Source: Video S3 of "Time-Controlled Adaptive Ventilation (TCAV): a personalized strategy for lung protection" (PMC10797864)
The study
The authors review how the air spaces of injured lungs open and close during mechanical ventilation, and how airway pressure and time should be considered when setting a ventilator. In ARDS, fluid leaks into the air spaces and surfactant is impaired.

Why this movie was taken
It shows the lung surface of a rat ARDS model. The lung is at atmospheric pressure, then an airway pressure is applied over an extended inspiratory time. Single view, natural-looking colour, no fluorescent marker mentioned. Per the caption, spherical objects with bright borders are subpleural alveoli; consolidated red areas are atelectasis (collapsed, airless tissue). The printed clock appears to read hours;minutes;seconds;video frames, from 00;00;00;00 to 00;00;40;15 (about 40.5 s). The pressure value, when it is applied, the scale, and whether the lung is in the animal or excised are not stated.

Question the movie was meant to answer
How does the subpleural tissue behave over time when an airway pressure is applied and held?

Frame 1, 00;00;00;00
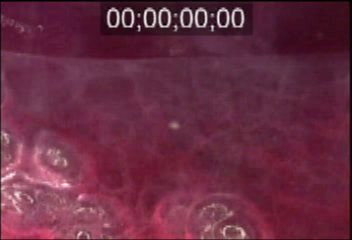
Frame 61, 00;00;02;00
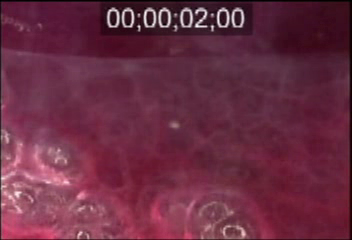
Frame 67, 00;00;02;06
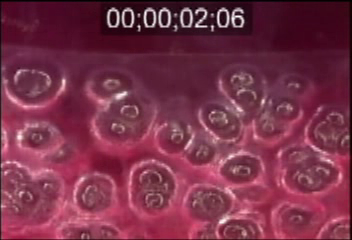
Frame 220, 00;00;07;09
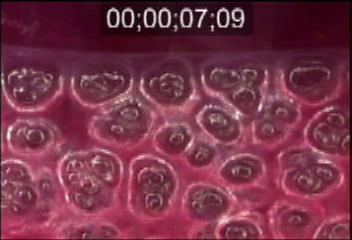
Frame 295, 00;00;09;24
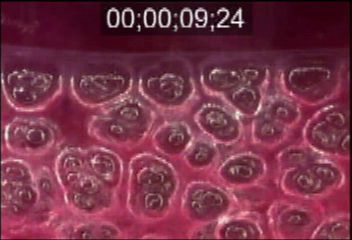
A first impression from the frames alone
The first rapid opening falls on the same 2 s timing as all later pulses. Seen in frames and earlier notes: pulses start near 3.9 s, then every 2 s, including 9;24 to 9;27, 13;24 to 13;27, 17;24 to 17;27 and 27;24. Extrapolated back, one would start near 1.9 s, which is when the surface first moves before the mass opening. The clearest later events (the marginal snap near 3.9 s, the parting of lobes near 13;27, the lobe jump near 27;24) also begin at pulse onsets. Inference: one cyclic device, such as a ventilator, may have started the inflation and then kept perturbing it, so the protocol may be a hold with superimposed cycles. That weakens a purely time-at-pressure reading and raises the possibility that pulses gate recruitment.

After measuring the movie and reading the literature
One lung lobe opened stepwise with repeated pulses
In a movie said to show collapsed rat lung opening under one held air pressure, the lung surface jolts every two seconds, one growing air-filled lobe gained ground in each of 17 jolts but not between them, and the first opening falls on the same beat.

Two tests limit this report: no pressure record could be examined, and the start-on-the-beat match failed in the one other real-lung movie.

The movie is offered as collapsed rat lung opening gradually under an applied pressure. The surface is not at rest. It jolts vertically every 2.0 s, 18 of 18 times, stays displaced for about 0.65 s and partly returns while the burned-in clock stays still. Later pulses alone give a period of 59.92 +- 0.04 frames and a zeroth onset at frame 56.6 +- 0.4. Tissue first shifts at frames 55-61, just before many air spaces appear at frame 64. The first reader's timing is right to one image, but it is one coincidence, with about a one-in-ten chance of luck.

A lobe at the left is more telling. Between frames 118 and 1132 its tip advanced across 17 of 17 pulses, 65.1 px in all, and -0.1 px over the rests. It recoiled 0.5-3.5 px at the end of 16 pulses. An earlier trace without a hand-set corridor agreed for 10 of 10 pulses before losing the tip. Whole-field change was larger across the pulse in 15 of 16 cycles. This is one lobe in one field, and shows timing, not cause.

Some evidence goes the other way. Between frames 76 and 114, before the second beat, the same tip advanced about 7 px with no pulse. The marginal unit that appeared at frame 118 kept enlarging after its pulse ended. The last cycle showed more change in rest. So early opening also proceeds with time.

The cause of the jolt is untested. It is almost rigid, with about 0.2% vertical and no horizontal excess strain. Rate, duty cycle and recoil favour ventilator pulses added to the hold; a mechanical jolt is the main rival. The excised lung in S4 changes rhythmically every 1.83 s, but weakly, with early bursts off the beat, and gating was not tested there.

The review reports recruitment without a change in pressure; Figs 2 and 3 show no trace of this experiment. A sister paper gives 40 cmH2O for 40 s and a 2 s delay; both movies are still until about 1.9 s, so that delay may be lead-in. The 2009 original could not be opened. Ratchet recruitment is already proposed, and growth at plateaus is reported. What remains new is the step-by-step growth of one lobe here. The original pressure record would decide.

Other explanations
(1) Camera, table or whole-specimen jolt with no pressure change (0.2). For: near-uniform translation, including glare. Against: the tip advances and recoils relative to registered tissue, but a jolt could itself trigger opening, so this is not excluded. (2) Release pulses, as in APRV, with the 0.65 s phase at low pressure (0.05). Against: the tip advances in that phase and recoils after it. (3) Heartbeat or spontaneous breathing (0.05). 30/min is far below rat heart rate (established knowledge); S4, with a similar rhythm, is excised. (4) Codec or splice artefact (<0.02): clock still, separate on and off edges, tissue changes persist. (5) Coincidence or editing for the start only (0.4): both clips move first at about 1.9 s, which suggests a 2 s lead-in; the phase match has about 10% chance of luck and is absent in S4. (6) Creep with time at constant pressure: contradicted for the tracked lobe after frame 118, but supported for early growth (frames 76-114 and the marginal unit to 154) and not excluded elsewhere, since rest change (1.18) was not separated from noise.

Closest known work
Nearest opened: PMC10380509, same group and apparently the same two videos: 40 cmH2O held for 40 s, about 2 s delay, rapid then gradual opening. Same: the gradual opening. Different: passages read mention no jolts, steps or rest-phase standstill; movement first appears at 1.9 s, so the delay may be lead-in (inference). PMC10646689 (opened, passages): proposes ratchet recruitment over breaths, from a model and the newborn; same idea, no such measurement in the passages read. PMC4069582 (opened): alveolar size rises during 5 s plateaus in rats, supporting time dependence. PMC7105828 (opened): describes the 2009 study as static pressure. PMC2660249, the 2009 original, could not be opened and may already describe the cycling. PMC4614491: search abstract only. Left as new: pulse-by-pulse steps of one lobe in this video.

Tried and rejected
Library phase correlation failed and was replaced by an iterative gradient fit, checked on a synthetic shift (1.30, -0.69 for 1.3, -0.7). Unconstrained lobe traces jumped to an internal line after about frame 716 or 535; replaced by a +-5 px hand-set corridor whose waypoints include the big jumps at 418-436 and 838-850, so those two sizes are less independent. Without those two cycles, 15 of 15 remain positive. Raw S3 spectrum peaked at 1.5 Hz, a harmonic. Short-window S3 change points not used. Pulse before inflation near frame 16 not established. S4 start-phase match failed. One script had a syntax error.

